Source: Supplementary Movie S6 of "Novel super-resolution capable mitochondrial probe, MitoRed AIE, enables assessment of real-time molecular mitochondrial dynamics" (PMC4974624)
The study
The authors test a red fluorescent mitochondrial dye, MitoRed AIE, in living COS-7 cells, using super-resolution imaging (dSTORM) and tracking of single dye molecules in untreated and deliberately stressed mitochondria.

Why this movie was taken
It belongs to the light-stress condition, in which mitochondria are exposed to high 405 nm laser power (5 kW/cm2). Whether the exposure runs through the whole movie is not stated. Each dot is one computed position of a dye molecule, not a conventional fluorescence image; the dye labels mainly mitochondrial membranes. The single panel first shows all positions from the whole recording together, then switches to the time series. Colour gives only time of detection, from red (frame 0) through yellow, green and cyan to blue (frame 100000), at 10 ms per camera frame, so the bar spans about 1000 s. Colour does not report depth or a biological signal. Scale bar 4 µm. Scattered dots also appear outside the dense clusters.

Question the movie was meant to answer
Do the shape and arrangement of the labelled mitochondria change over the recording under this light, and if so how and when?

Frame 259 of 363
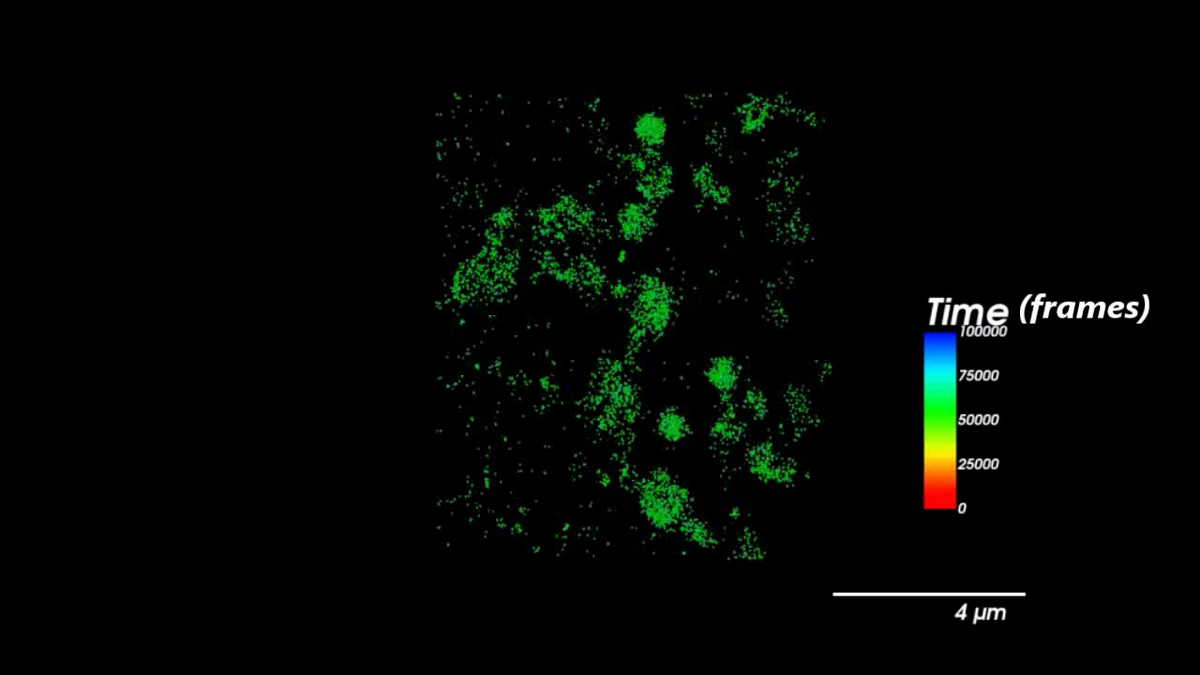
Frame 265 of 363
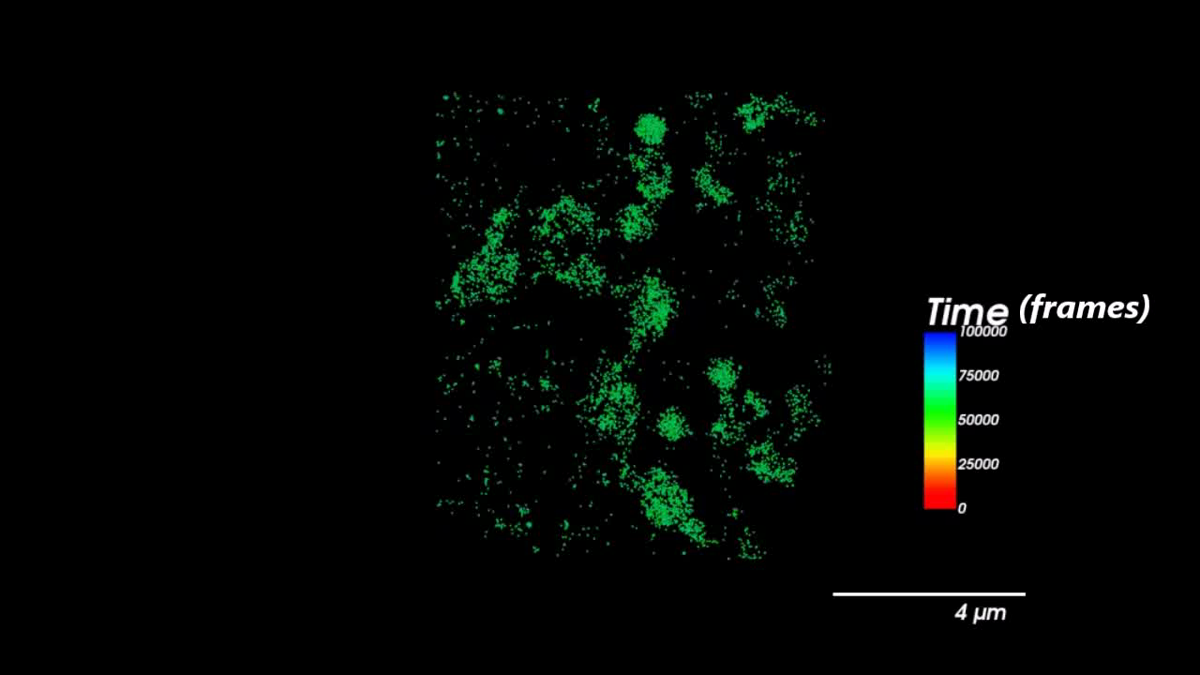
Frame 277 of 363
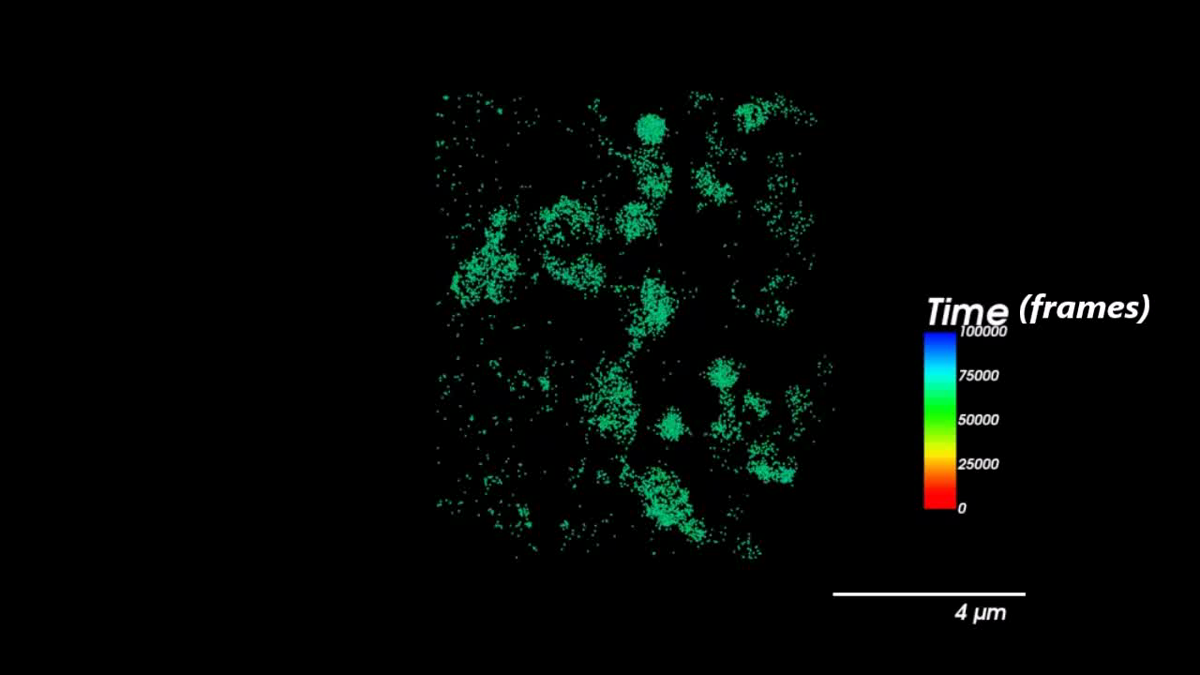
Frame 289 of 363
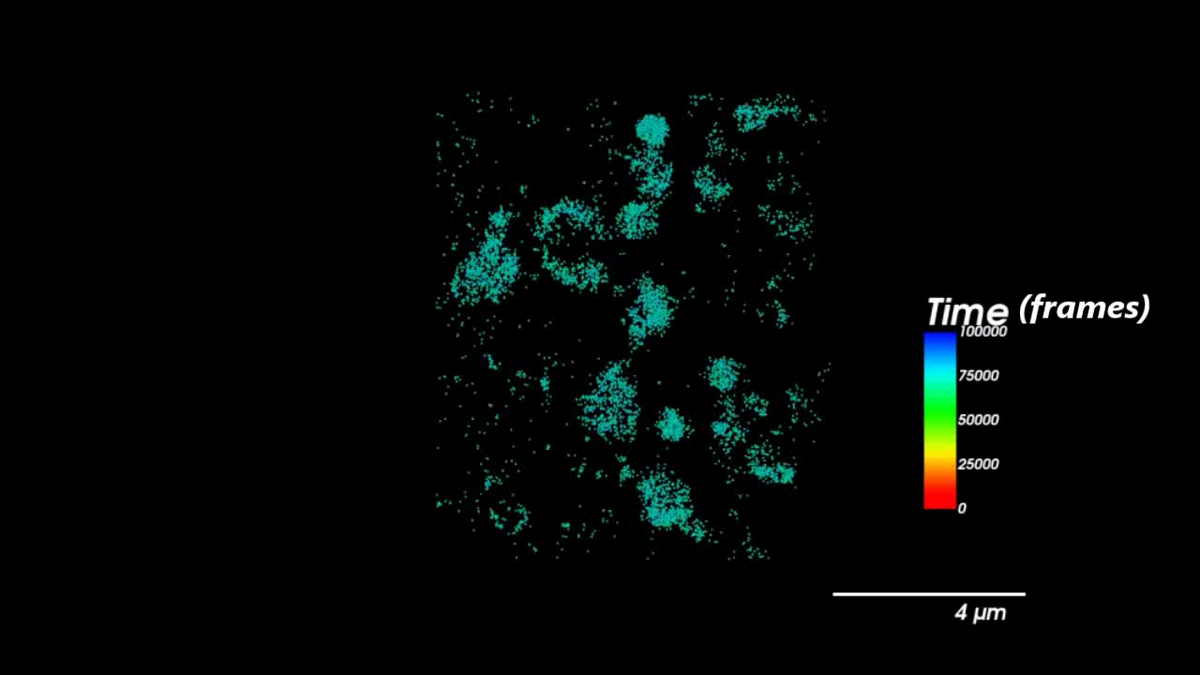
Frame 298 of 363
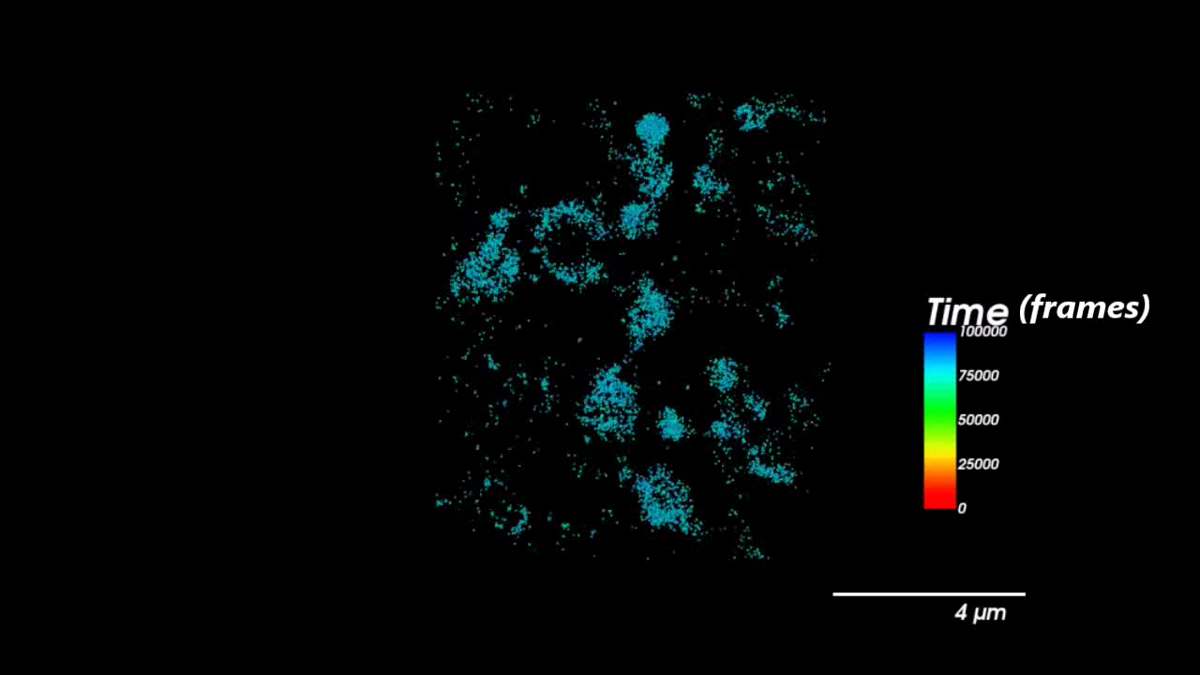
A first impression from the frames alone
Two facing mitochondrial strands thin into rims around a clearing, round, almost detection-free space. Seen: two loose bands with a sparse middle (present from the early slices) become narrow curved rims by about frames 298-316, and their shared centre loses nearly all detections. Successive slices redraw the same curve, so one chance sampling gap is unlikely. The notes weighed a curled mitochondrion, membrane pressed outward by matrix swelling, and two bent neighbours. Another inference is that an unlabelled round body (swollen endolysosome, lipid droplet, dilated ER or vacuole) sits or grows between the strands and they mould around it. Rims that thin while their inner edge becomes rounder would fit that. Curling or indentation after loss of membrane voltage (established in other cells) and a change of focal plane remain alternatives.

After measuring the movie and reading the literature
Light-stressed mitochondria sharpen into an open ring
In one place in one movie of light-stressed cells, two curved stretches of mitochondrion that already faced each other narrow into a C-shaped rim about 1.4 micrometres across while dye detections in the middle almost vanish, an appearance the paper shows and others describe for damaged mitochondria.

Not testable here: what fills the middle, whether the bands are one organelle, and whether the light causes the change. There is no second marker, no depth display and no unexposed equivalent. The finding is one structure among 13 dye-dense clumps in one movie.

Seen: in the earliest slices two mitochondrial bands already face each other across a sparse wedge, and many slices show a faint bridge on the left. The right side stays open. It is a C about 1.4 um across, not two strands closing into a ring.

What changes is the middle and the band width. Relative to the rim, interior signal is 0.34-0.49 up to frame 277, then 0.09 at frame 304 and 0.04 at frame 337. Equally sparse regions typically keep 87% of their density, the core 10-22%. The band narrows from 0.33 to 0.25 um while four solid clumps stay at 0.48-0.50 um, so display blur is not the reason.

Several measurements weaken the story. Against the earliest slices the dot-count loss is not significant at frame 304 (p=0.20) and marginal at 337 (p=0.02), because part of the contrast is haze that built up mid-recording and then cleared. Some other sparse places lost as much, scattered background fell too, and an automatic hollow search also flags ordinary gaps. Slices overlap in time and the ending is nearly all one repeated picture.

A growing round body should push the rim outward. The midline stays at 0.63-0.75 um, the inner edge moves about 0.1 um and the outer edge does not expand. Most lost interior signal belonged to the ragged inner margin of the upper band. This is narrowing, not displacement.

I favour, at about 50%, a C- or cup-shaped mitochondrion round cytoplasm; a swollen mitochondrion with dye only at its edge, the authors' general reading, is close behind.

The paper plots empty rings after UV (Figs 3B, 4D, S4B) and says fragmented mitochondria appear empty because they have fewer cristae. Ring-like mitochondria also appear in its untreated Fig. 2B,C and in S5, so the outline is not specific to light stress. Illumination producing round hollow mitochondria (PMC8161535) and uncoupling producing C and ring outlines (PMC5762872) are in print. Only the timing of one example is left as new.

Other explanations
1) A swollen, cristae-poor mitochondrion with dye only at its edge, the authors' general reading; about 32%. For: their text and UV figures, the thinning rim, and photo-swelling to round hollow structures. Against: permanently open right side, gap from the start, outer edge not growing. 2) An unlabelled round body growing and moulding the strands; about 5%. For: inner edge becomes rounder. Against: rim midline does not move outward, inner edge shifts only about 0.1 um, outer edge does not expand; the needed marker test cannot be run. 3) Focus change, membrane leaving the plane, or display loss of sparse dots; about 13%. For: scattered background also falls, 0.007 to 0.002, some other sparse places lose as much, no depth information. Against: the typical equally sparse region keeps 87%, rim brightness and solid-clump width stay constant.

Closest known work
Nearest, PMC8161535 (opened): extensive illumination swells mitochondria, cristae deform and break, and they become 'round, hollow structures'; rounding also in COS-7. Same: light and hollow end state. Different: dye, microscope, and clear swelling instead of a pre-existing C. PMC5762872 (opened): CCCP gives C, U and ring outlines, mostly indented spheroids with a cytoplasmic lumen; it also cites ring mitochondria under continuous light in chick pigment epithelium. Same shape class, different stress, solved by volume electron microscopy. PMC4974624, the source paper (opened): UV rings plotted. PMC4247758 (abstract only): mitochondrial spheroids. Left as new: only the timing and measured narrowing of one C-shaped example.

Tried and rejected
Raw dot counts alone: late blue slices are dimmer and chroma-blurred, total detected dots fall from about 1300 to 530; replaced by normalised brightness, a solid-clump control and density-matched regions. Automatic hollow search as a count of hollow mitochondria: rejected, it mostly finds gaps between mitochondria. Expanding circle: rejected, mid-rim radius flat. Closed ring: rejected, right gap permanent. First crop missed the image.

